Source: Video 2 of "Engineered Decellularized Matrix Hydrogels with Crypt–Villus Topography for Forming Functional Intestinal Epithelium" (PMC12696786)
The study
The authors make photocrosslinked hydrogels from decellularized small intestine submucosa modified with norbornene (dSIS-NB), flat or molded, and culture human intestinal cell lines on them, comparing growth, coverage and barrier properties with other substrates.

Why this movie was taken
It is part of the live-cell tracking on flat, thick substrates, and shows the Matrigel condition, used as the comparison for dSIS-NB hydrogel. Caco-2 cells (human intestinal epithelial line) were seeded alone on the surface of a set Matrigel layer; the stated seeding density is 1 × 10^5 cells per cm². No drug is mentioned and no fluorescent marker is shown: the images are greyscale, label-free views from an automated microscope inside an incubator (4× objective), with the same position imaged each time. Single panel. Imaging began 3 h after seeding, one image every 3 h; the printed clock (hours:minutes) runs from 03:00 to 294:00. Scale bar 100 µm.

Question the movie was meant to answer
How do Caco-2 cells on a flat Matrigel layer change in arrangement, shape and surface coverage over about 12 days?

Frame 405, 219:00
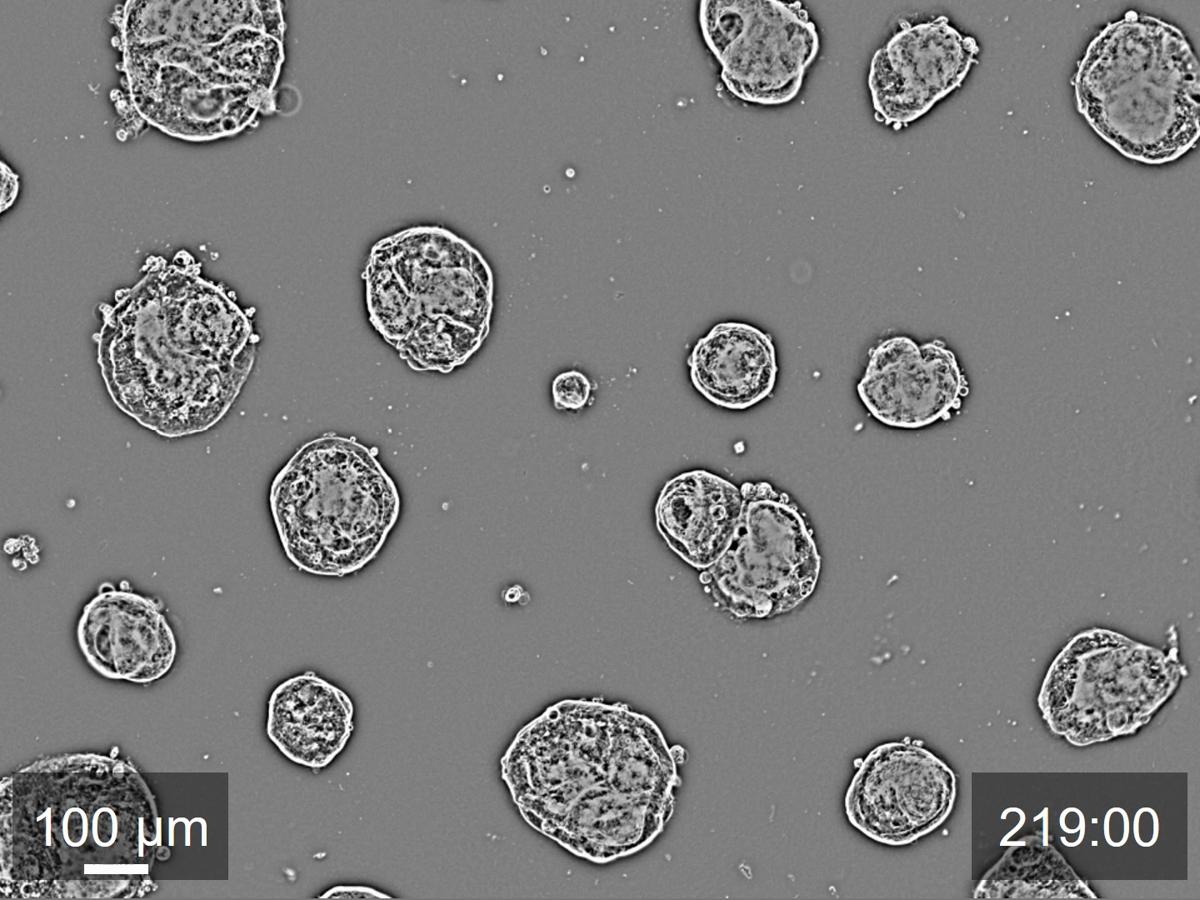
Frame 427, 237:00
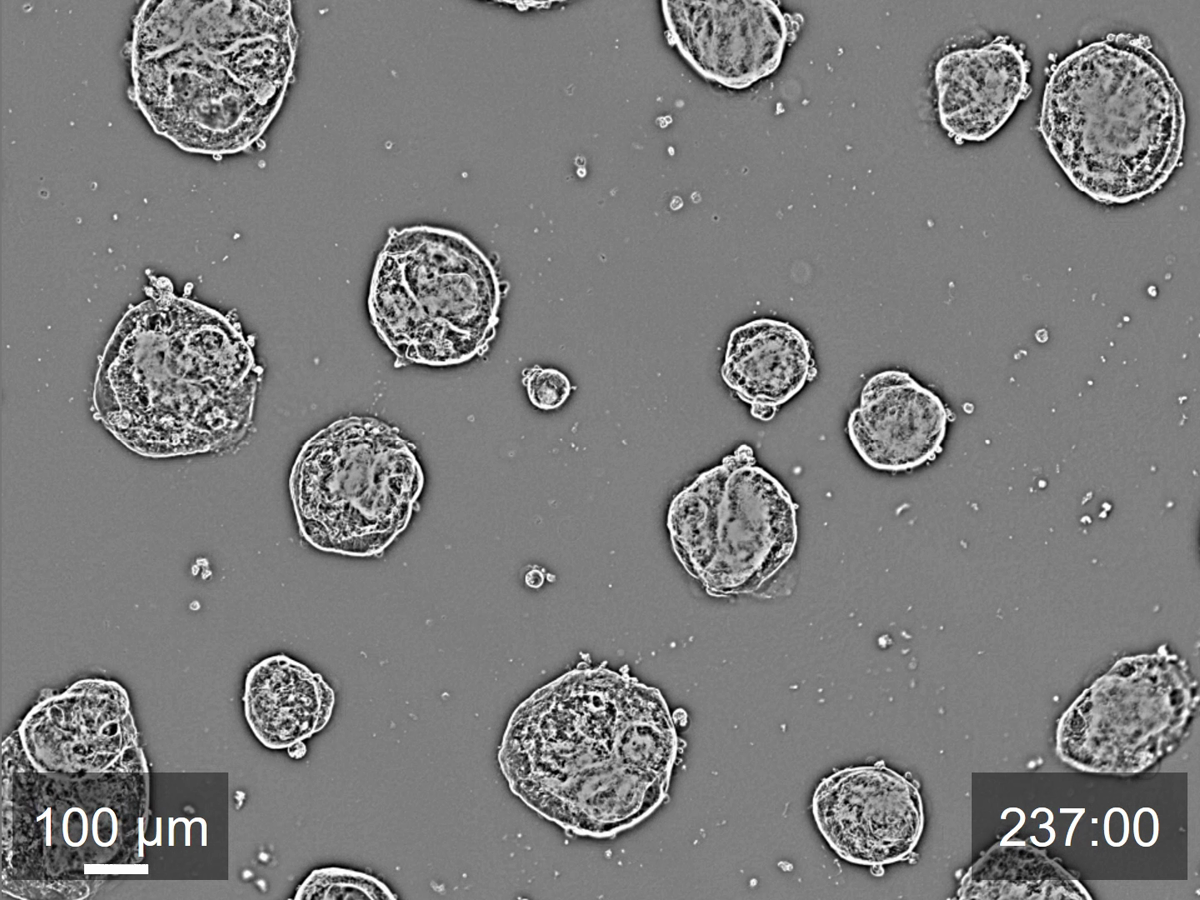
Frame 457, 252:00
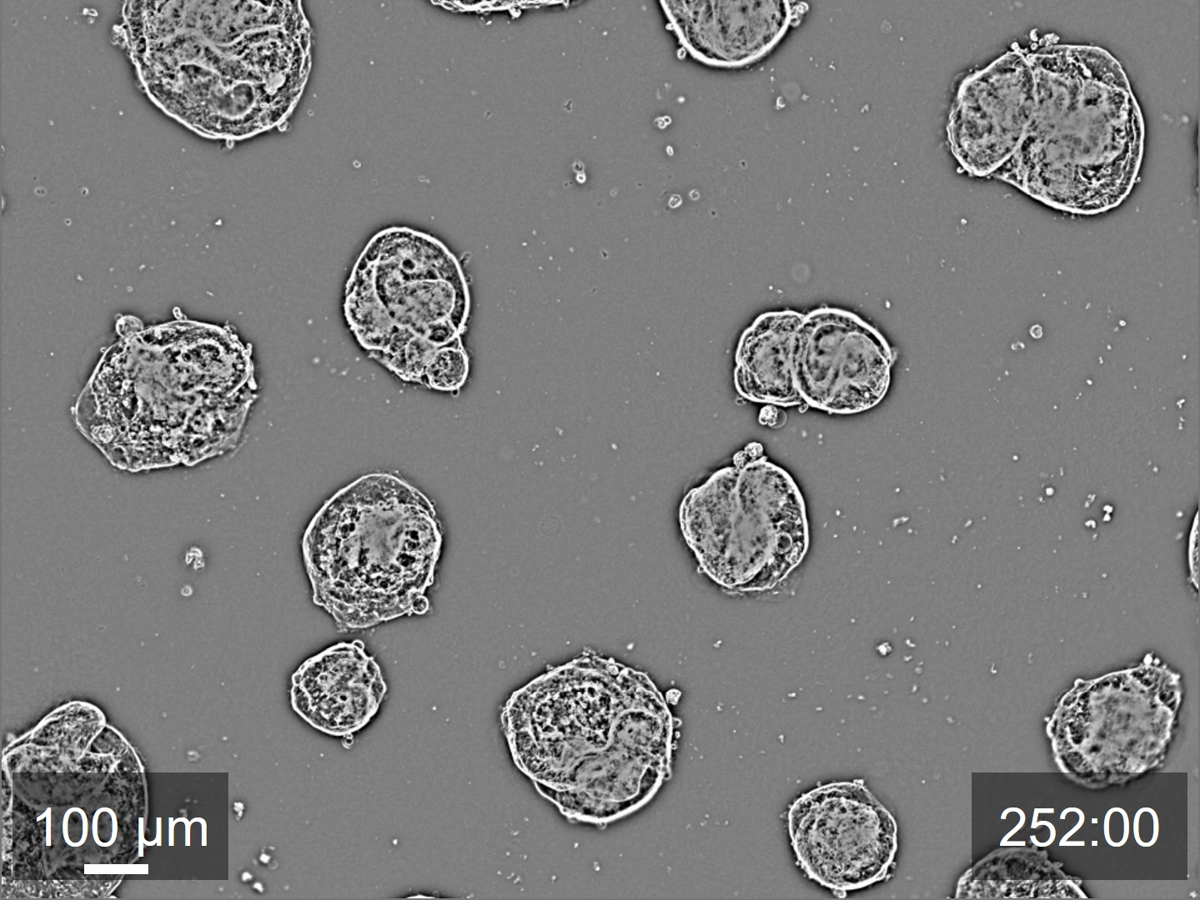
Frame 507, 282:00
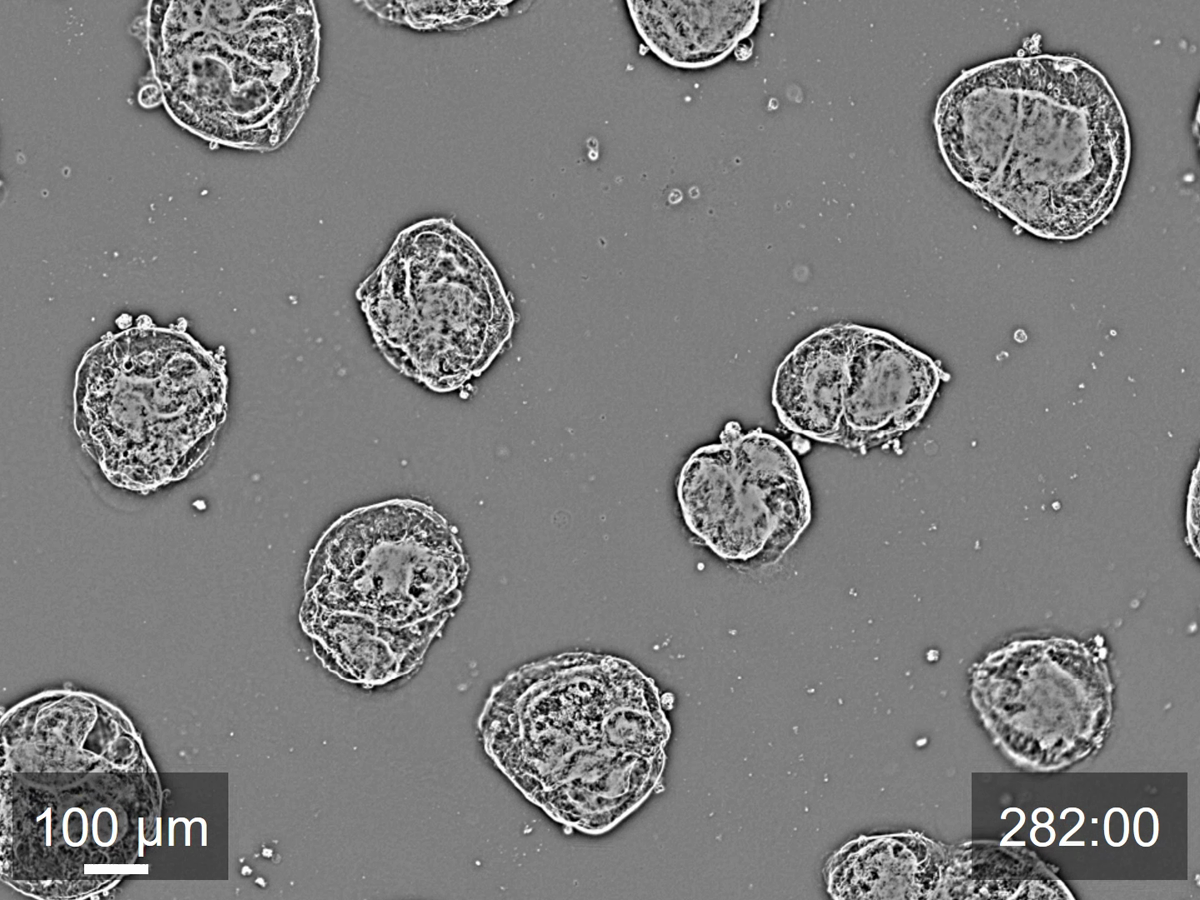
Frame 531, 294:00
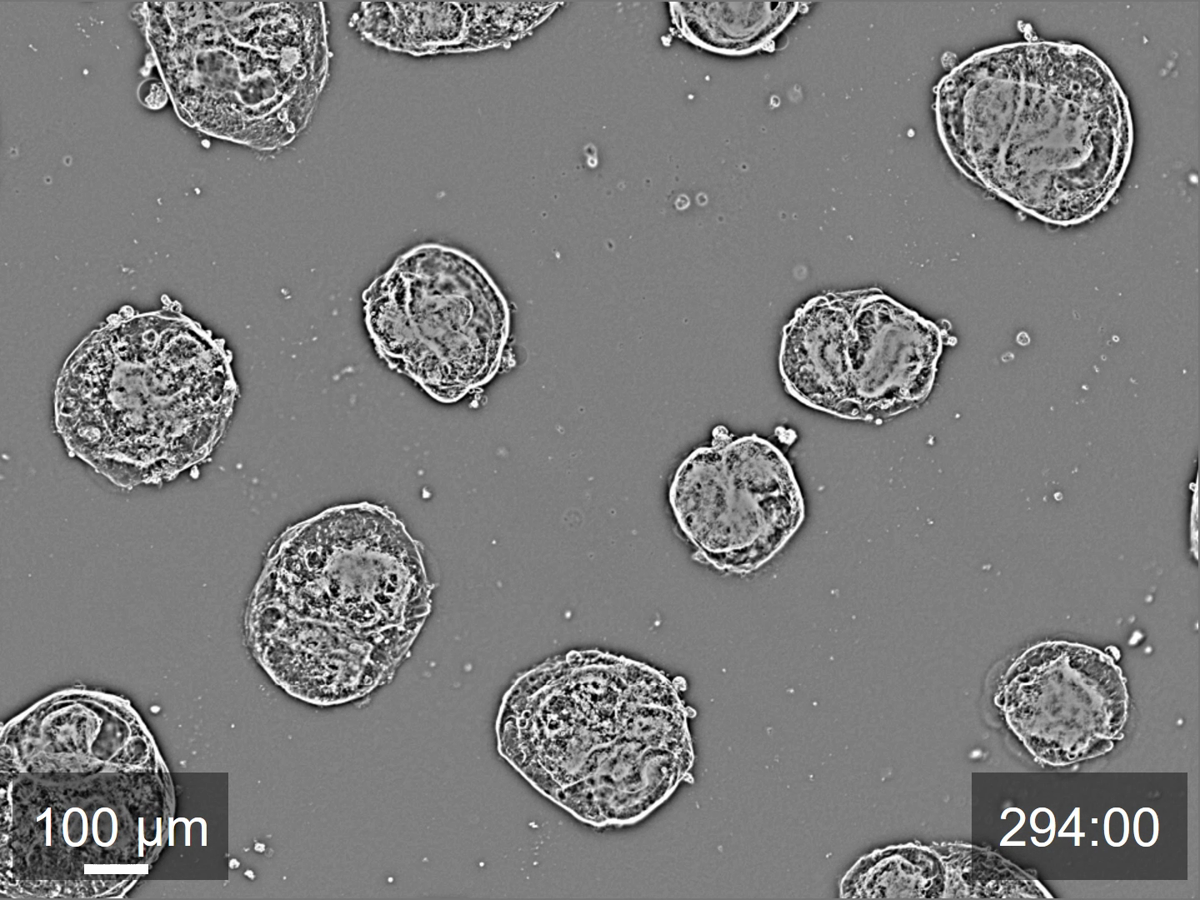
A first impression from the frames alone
A shared outer envelope smooths around two cores that stay separate. Seen: after contact the pair keeps two lobed interiors. From about 264 h one continuous outer contour surrounds both, and at 282-294 h two kidney-shaped cores remain, separated by a dark cleft that is at least as distinct at 294 h as earlier. The upper-right mass similarly shows an inner contour set inside its outer margin, with a straight seam, to the end. Established: in liquid-like tissue fusion, the outline and the interface are expected to relax together. Inference: a mobile peripheral layer, or a flattened skirt of cells, may wrap both partners while polarized interiors do not mix. Outline rounding would then not measure true tissue fusion. Facing apical surfaces could explain why the cleft does not heal.

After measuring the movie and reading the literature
Merging gut-cell clumps share a rim, keep cores
In one clear pair of human gut-cell clumps merging on soft Matrigel, the outer edge became one smooth outline within about a day while the line between the two original clumps stayed visible for at least two days; other mergers showed this weakly or not measurably.

Whether the cells of two merged clumps mix, what the rim is made of, and which membrane lines the cleft cannot be tested in this label-free, single-plane movie. What can be tested is whether the outline and the internal seam relax together.

In one pair they do not. The two Caco-2 aggregates right of centre touch at 240 h. Solidity rises from 0.93 to 0.98 and aspect ratio falls, unevenly, from 2.1 to 1.3 by 294 h. From 264 h one bright contour surrounds both. The seam, compared with displaced lines in the same bodies, is about twice as bright as background at 243, 264 and 294 h, but dips to z 1.0-1.8 at 246-252 h. Images are held about seven frames each, with none between 270 and 282 h.

This is not shown to be general. Of six mergers scored, the seam is clear at the end in one, weak in three and undetected in two. The upper-right mass loses its seam at 258-267 h and regains a faint line that could be a fold. The lower-left seam weakens from z 6.6 to 1.5. The centre merger has a seam plain to the eye at 222 h that scores only 1.6, so the test has low power in small, folded bodies and its negatives there are weak.

The envelope is also not created by fusion. Larger partners carry a rim around a core before contact, and so does an aggregate seen touching nothing for about 60 h, although it may descend from an older merger.

The preferred reading is that thin margins join quickly while thick cores remodel slowly. Video 4 shows a Matrigel cluster with F-actin-rich surfaces along open clefts, and Figure 1h shows ZO-1 at the outer edge of a co-culture cluster, so buried apical-like surfaces are plausible but untested. The main rival is projection: early on, one body visibly overlaps the other. Ordinary slow healing remains possible.

The source paper reports clustering and cluster thickness, not fusion mechanics, in the text, figure and legends examined; the images of Figures S3 and S6 could not be displayed. The nearest precedent is airway organoids, which form a shared cellular envelope that smooths the outline while the interface is described as lasting days to weeks. There, Matrigel suppressed envelopment. What is left as new is one clear example in Caco-2 aggregates on Matrigel: a modest new case of a known kind.

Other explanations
1. Projection or focus: one dome overlaps the other and the seam is an edge seen through tissue. About 25%. For: at 243-258 h the right body's complete rim overlaps the left body; an aggregate with no neighbour shows crossing contours. Against: from 264 h one contour joins both bodies and the neck fills.
2. Ordinary slow fusion caught before healing, with no special margin. About 15%. For: seams weaken in the lower-left merger and are undetected in two older mergers. Against: no downward trend over 54 h in the clear pair.
3. Growing or spreading skirts independent of fusion: a likely contributor, since rims precede contact; does not by itself explain the seam.
4. Image artefact: under 5%. Repeated frames do not create the trend, though the band-passed look exaggerates edges.

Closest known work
Nearest: PMC8097322 (opened), airway organoid fusion. Contacting organoids form a cellular bridge that becomes a shared envelope and smooths the contour, while an interfacial adhesion disk is described as disintegrating over days to weeks. Same: fast outer joining, slow interface. Differs: airway stem-cell organoids modelled as fluid-filled shells, floating, with envelopment strongly reduced by Matrigel. Left as new: only the setting, Caco-2 aggregates on top of Matrigel, clear in one pair.
PMC7387529 (passages opened): spheroid fusion departs from the liquid-drop model and depends on structure; epithelial spheroids have an outer zone with partly restored polarity. No shared rim with separate cores in the passages read.
PMC12238380 (passages opened): MDCK lumens separated by cell junctions fuse over about 60 h; inside one cyst, not between aggregates.
PMC4366230 (passages opened): tumour aggregates coalesce in Matrigel through facilitator and probe cells; seam persistence not found in the passages read.
PMC5338862 (abstract opening only, not opened): melanoma coalescence in Matrigel.

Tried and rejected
An automatic seam finder over all angles locked onto rims and scored bodies without an obvious seam as high as merging pairs; rejected for seams. Hand-placed seams with displaced controls replaced it, but placement was not blinded, and the control lines hit rims and folds in small or folded bodies, so power is low there. Rejected: the rim as a product of fusion (it precedes contact); a continuous upper-right seam; seam persistence as a general rule for all mergers. Rim thickness and cell mixing could not be measured.

